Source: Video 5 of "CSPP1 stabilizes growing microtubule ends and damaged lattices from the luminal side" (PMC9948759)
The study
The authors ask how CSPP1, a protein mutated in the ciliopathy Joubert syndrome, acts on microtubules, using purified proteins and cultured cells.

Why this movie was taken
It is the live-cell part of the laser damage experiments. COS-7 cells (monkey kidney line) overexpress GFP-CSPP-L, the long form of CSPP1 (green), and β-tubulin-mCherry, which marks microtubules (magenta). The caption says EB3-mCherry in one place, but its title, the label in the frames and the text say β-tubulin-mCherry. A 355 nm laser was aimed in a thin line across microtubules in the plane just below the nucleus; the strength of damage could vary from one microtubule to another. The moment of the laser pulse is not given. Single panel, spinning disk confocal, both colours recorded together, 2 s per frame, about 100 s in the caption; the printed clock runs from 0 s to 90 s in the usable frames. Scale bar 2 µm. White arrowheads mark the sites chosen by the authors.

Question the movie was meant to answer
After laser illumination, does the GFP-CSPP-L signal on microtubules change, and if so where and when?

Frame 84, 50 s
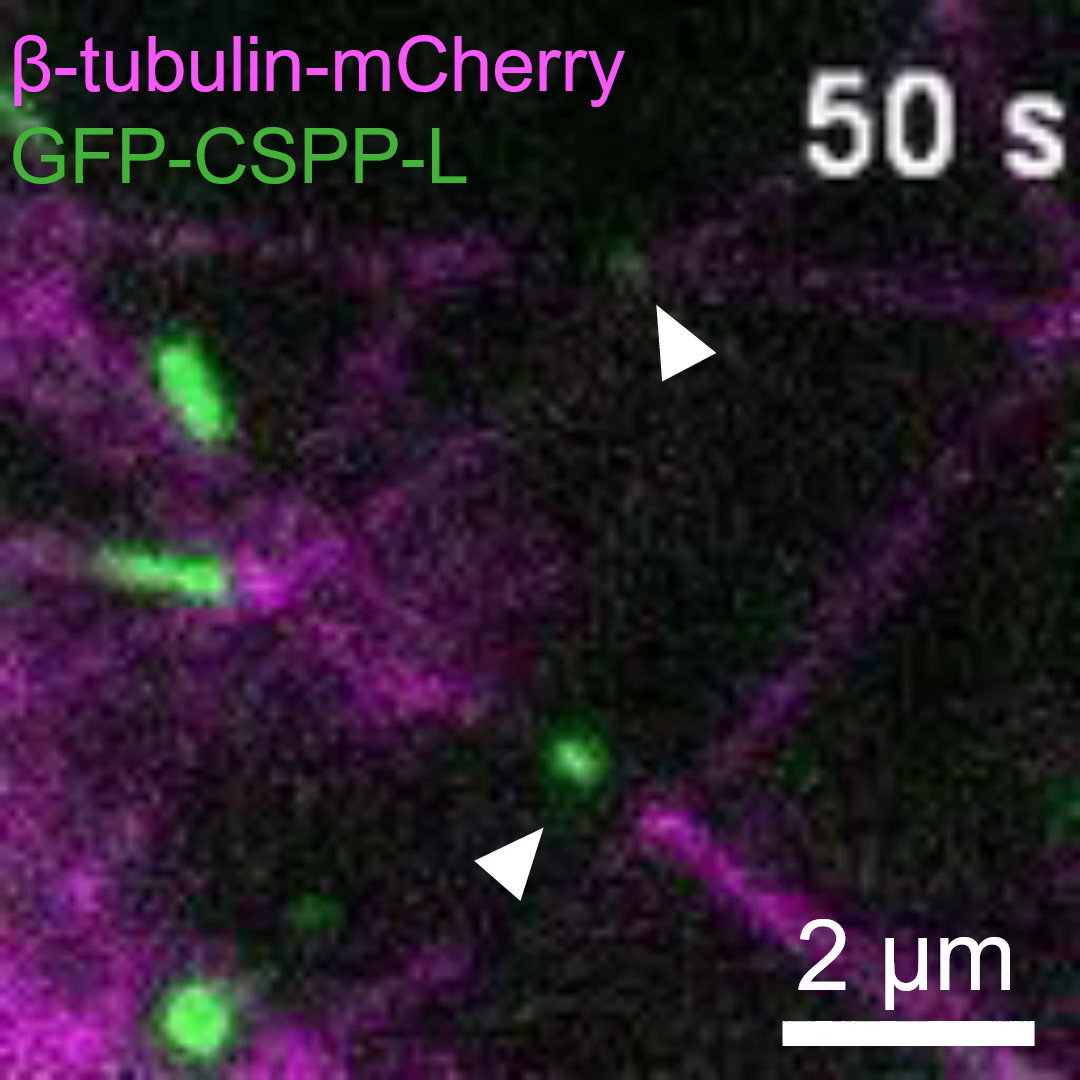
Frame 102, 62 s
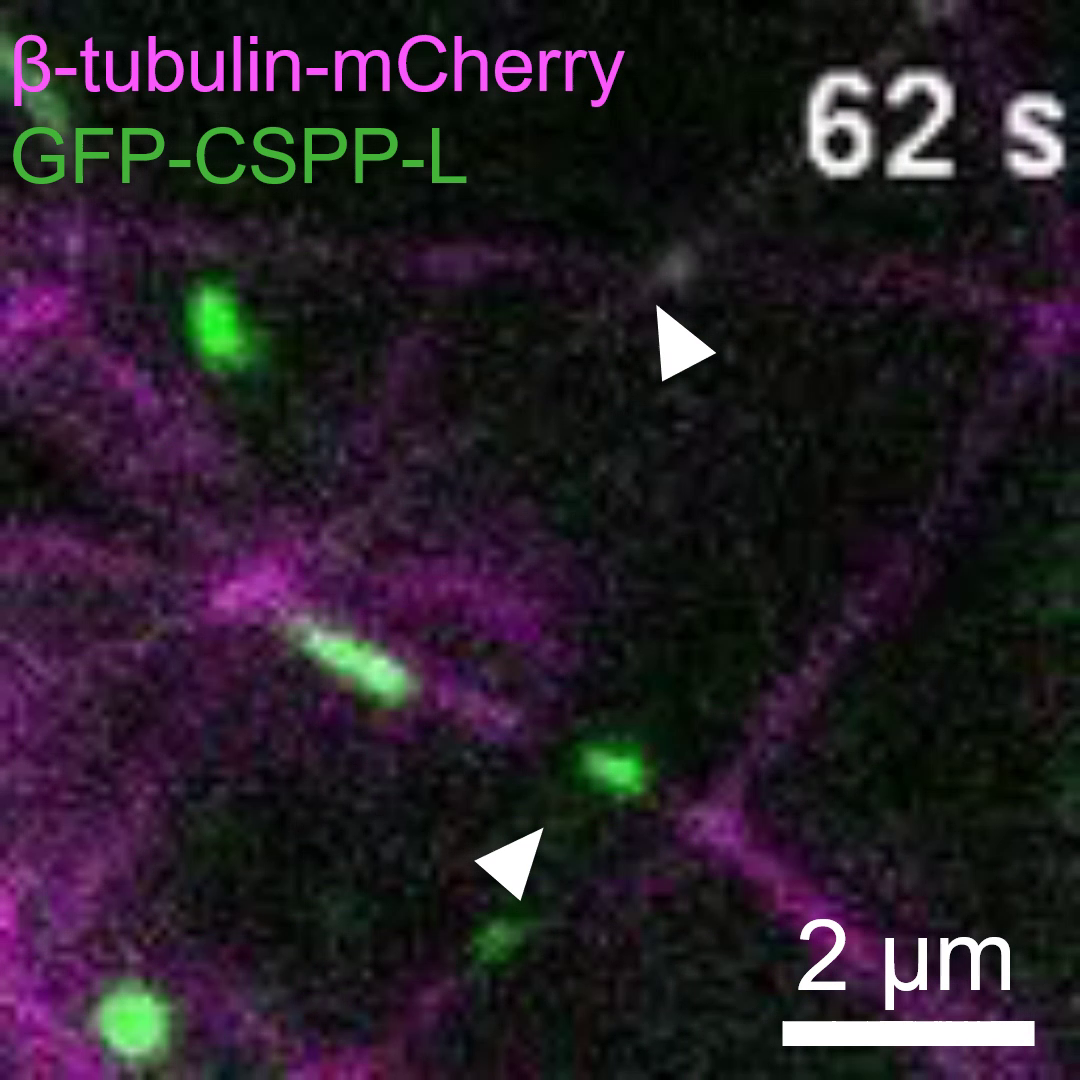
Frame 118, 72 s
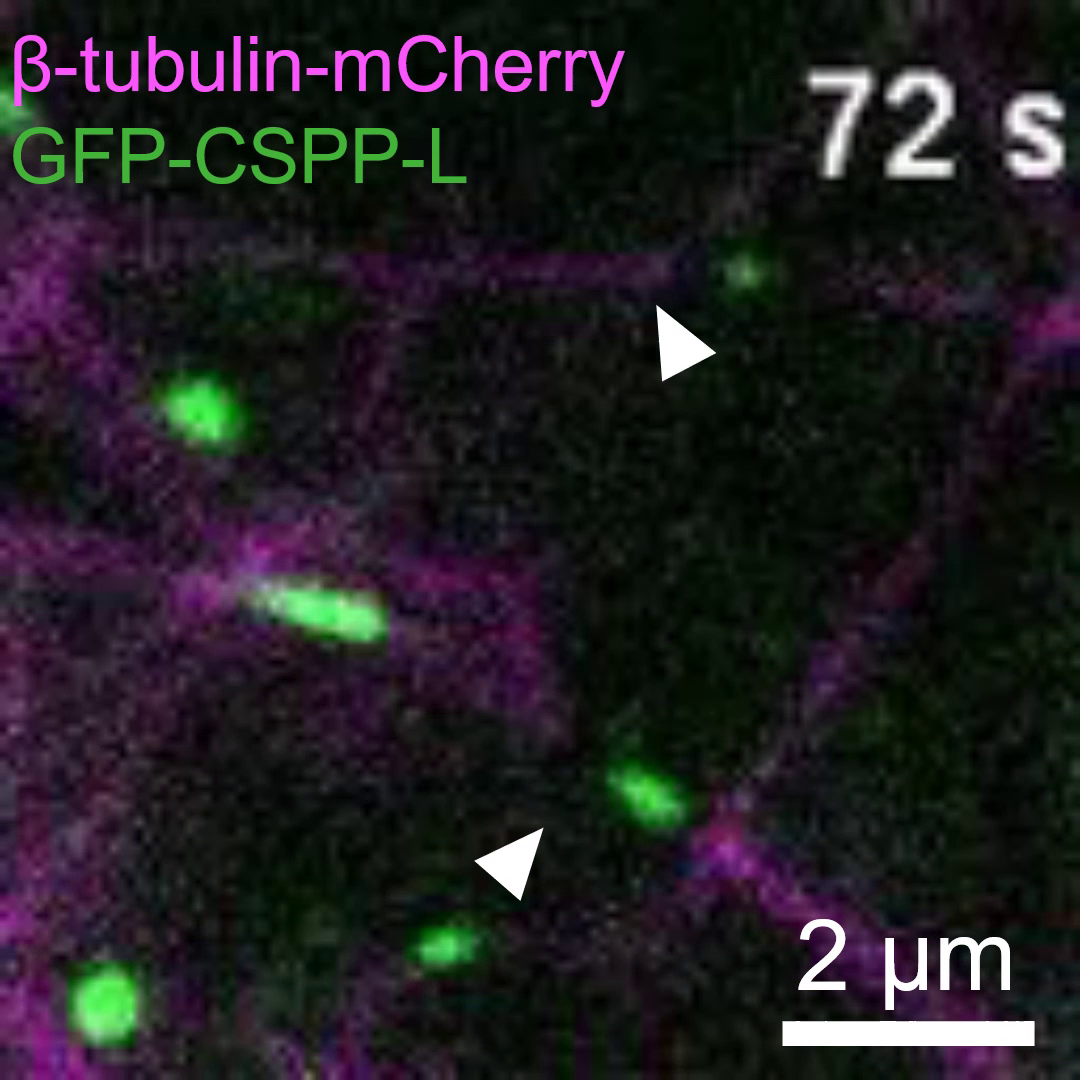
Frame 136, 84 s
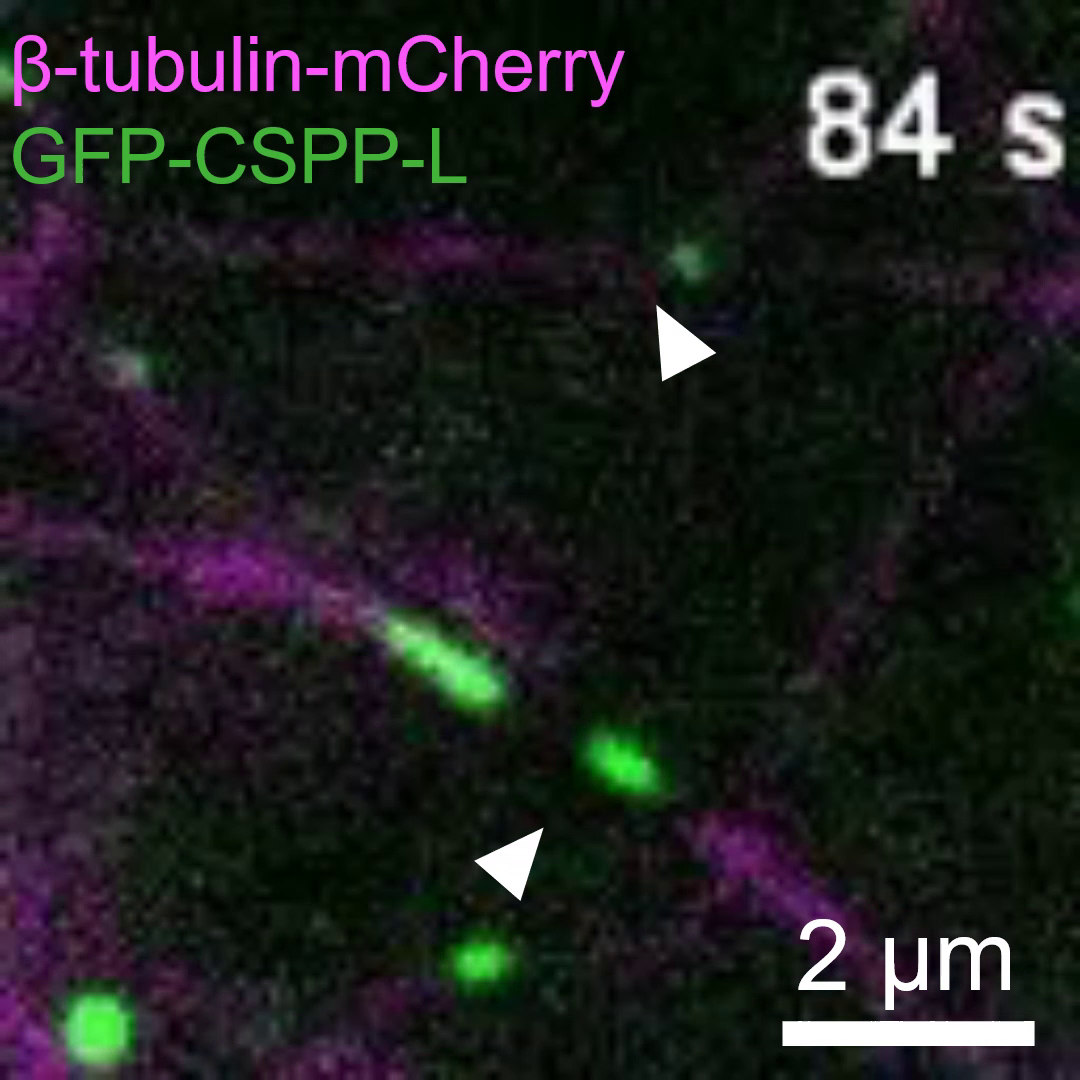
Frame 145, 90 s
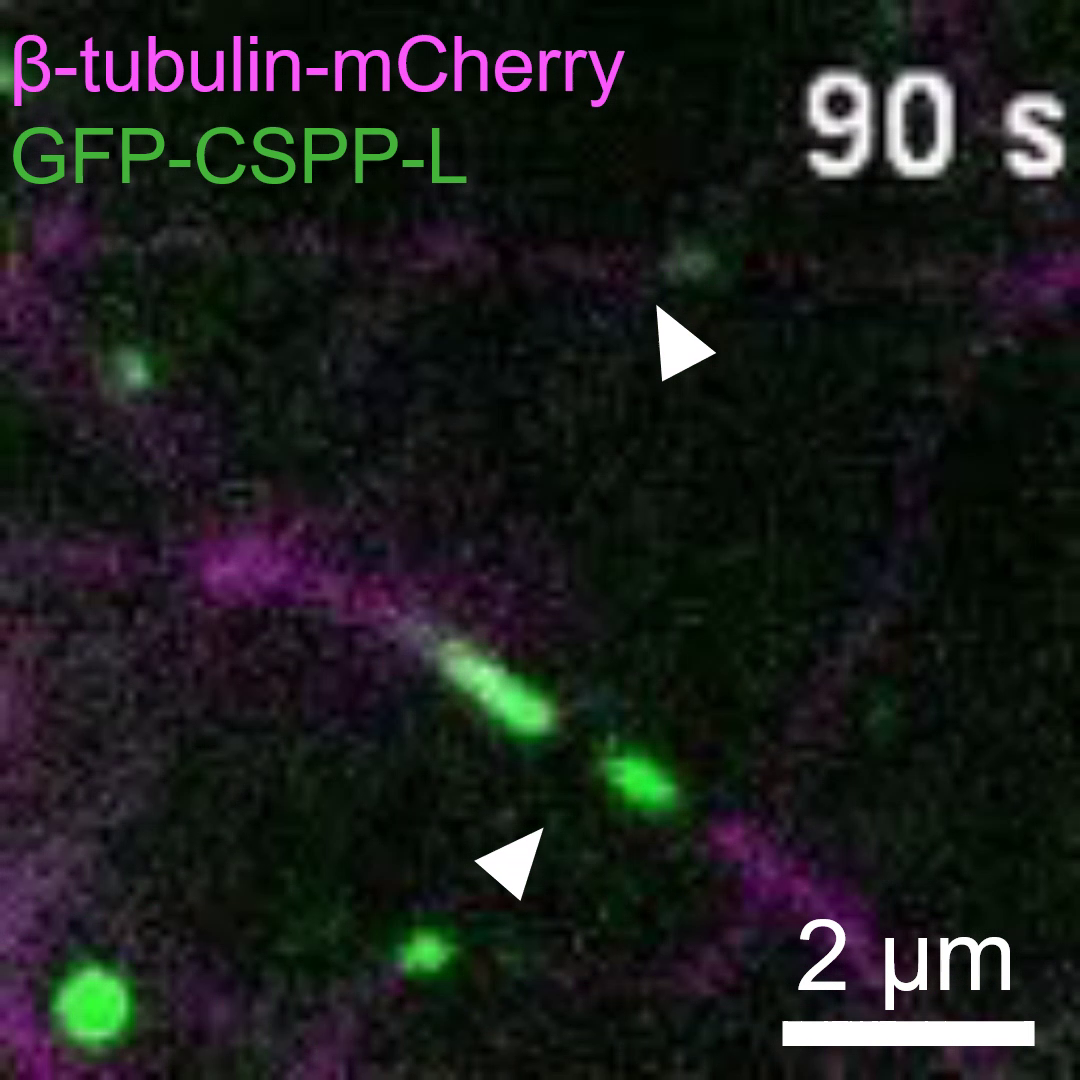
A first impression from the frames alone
Tubulin ahead of the older CSPP-L stretch is lost, and the remaining track ends at the stretch. Frames show near-side tubulin reaching beyond the older stretch toward the gap until about 76-78 s. By 84-90 s little is left ahead of it, while a clear tubulin track still enters its back. Established: the notes cite in vitro work in which CSPP1 accumulations induce pauses. Inference: a cut near-side microtubule may shorten late and stop at a pre-formed CSPP-L zone, so the zone would act as a firebreak. The notes favoured sliding or buckling; the stretch does slide, so both may be happening.

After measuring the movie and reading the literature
CSPP1 patch slides; halted shrinkage not shown
In the one event filmed, tubulin in front of an older patch of CSPP1 does vanish, but the patch itself slides almost 3 micrometres forward across a moving, fading tangle of tubulin, and shrinkage that stops at the patch is not shown.

Three tests that would settle the matter cannot be run here: there is no focal series, no speckled tubulin and no second event. Everything below concerns one stretch in one cell.

The first reader saw tubulin in front of an older CSPP-L stretch vanish while a track behind it remained, and proposed that a cut microtubule shrank late and stopped at the stretch. The final arrangement is real; that cause is not shown.

At 70-72 s about 1.5 um of tubulin lies between the stretch and the near-side edge; by 78 s there is none, while tubulin persists behind the stretch to 90 s. Red signal on the stretch itself is partly bleed-through and cannot be trusted.

The main change is movement. From 50 to 90 s the front of the stretch advances 2.8 um at constant length. Its front and back step together (correlation 0.93, 20 steps), with reversals and steps up to half a micrometre in 2 s, as expected of a body being pushed and pulled rather than a growing tip. The field moves at most about 0.5 um and without a steady trend. Between 70 and 78 s the front advances 0.82 um and the tubulin edge shifts back 0.71 um, about half of it shared with the new CSPP-L spot.

Some measurements go the other way. The edge retreats briefly from the new spot, by about 0.1-0.35 um near 78-84 s, under all 12 settings tried, though by then it coincides with the stretch front. A box at the extreme tip dims relative to other tubulin, after having brightened when a fan of tubulin moved in. The wider region shows no lasting relative loss, but includes track behind the stretch. A second old rod in the field fades to a dot, so not every rod stays intact or in focus.

The stretch also came from a different track and joined the diagonal only at 54-60 s, so it may not lie on the damaged microtubule. I favour sliding of a CSPP-L-bearing microtubule amid tubulin that bent, defocused and bleached (about 75%). That the microtubule itself moved, and what moved it, are inferred.

The paper prints this cell in Fig. 5K-L; the old stretch enters kymograph 1 without comment in passages read. It classes the site as damaged, not severed, and already reports mobile paused CSPP-L ends and rescue at CSPP-L zones in vitro. Sliding stable microtubules that often survive cutting are known too. Nothing new is established; the firebreak remains an untested idea (about 7%).

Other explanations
1. Firebreak: a damaged end shrinks late and stops at the stretch (about 8%). For: end state; brief edge retreat and tip dimming; CSPP-L zones rescue shrinkage in vitro. Against: the 'stop' is not fixed in place, as the stretch keeps moving 0.5 um from 80 to 90 s; it came from another track; the loss begins more than a minute after the cut.
2. A short real shrinkage of some filament in the fan, unrelated to the stretch (about 8%). For: same dimming. Against: none decisive; untestable.
3. Bleaching and bleed-through alone (about 4%). For: red falls to about a third; bleed-through present. Against: tubulin behind outlasts tubulin ahead.
4. CSPP-L zone travelling along a static or growing microtubule, not sliding (about 5%). For: no tubulin speckles to exclude it. Against: constant length, reversals and speed.
Within the leading account, focus change, bending and one filament sliding over another cannot be separated.

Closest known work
Nearest: PMC9948759 (opened; the source). Same protein and cells: mobile paused CSPP-L ends, and rescue at CSPP-L zones in vitro. What is left as new: nothing established; only the untested idea of a damaged end halting at a pre-formed zone in a cell.
PMC9998657 (opened): stable microtubules in U2OS cells slide (about 0.7 um/s), loop and deform; about half survive 355 nm cutting. Different marker, no CSPP1; its sliding is faster than the mean advance here.
PMC8798045 (opened): SSNA1 stretches act as stable rescue points in vitro. Different protein.
PMC7280784 (opened): CLASP2 in vitro; severed microtubules regrow or are rescued along the lattice.
PMC11492122 (opened; comment): CSPP1 enriched at ends after laser ablation in cells, protects from MCAK. Primary paper PMC11285173 unavailable.
PMC12170345 (opened): CSPP1 and ciliary tip partners inhibit growth and shortening in vitro.
PMC3260198 (abstract only): GTP-analogue islands induce rescues.

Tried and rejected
Late shrinkage as the main cause: rejected by separating front advance from edge retreat, and narrowed, since a brief 0.1-0.35 um retreat appears under all settings. Field drift as the cause: a first test was invalid (it returned exactly 0.00 everywhere, its box touched an overlaid arrowhead) and a second crashed; the third recovered a known shift and gave at most about 0.5 um. The top-microtubule check in a check locked on its box edge and was not used. Tracking of the upper rod in a check jumped between objects; only the view in a check is used. 'Ahead' mean and 'aheadSum' fall steeply because the sampled area shrinks; not used as loss. Red on the stretch as proof of track: rejected. V1 and V2 as repeats: unsuitable.

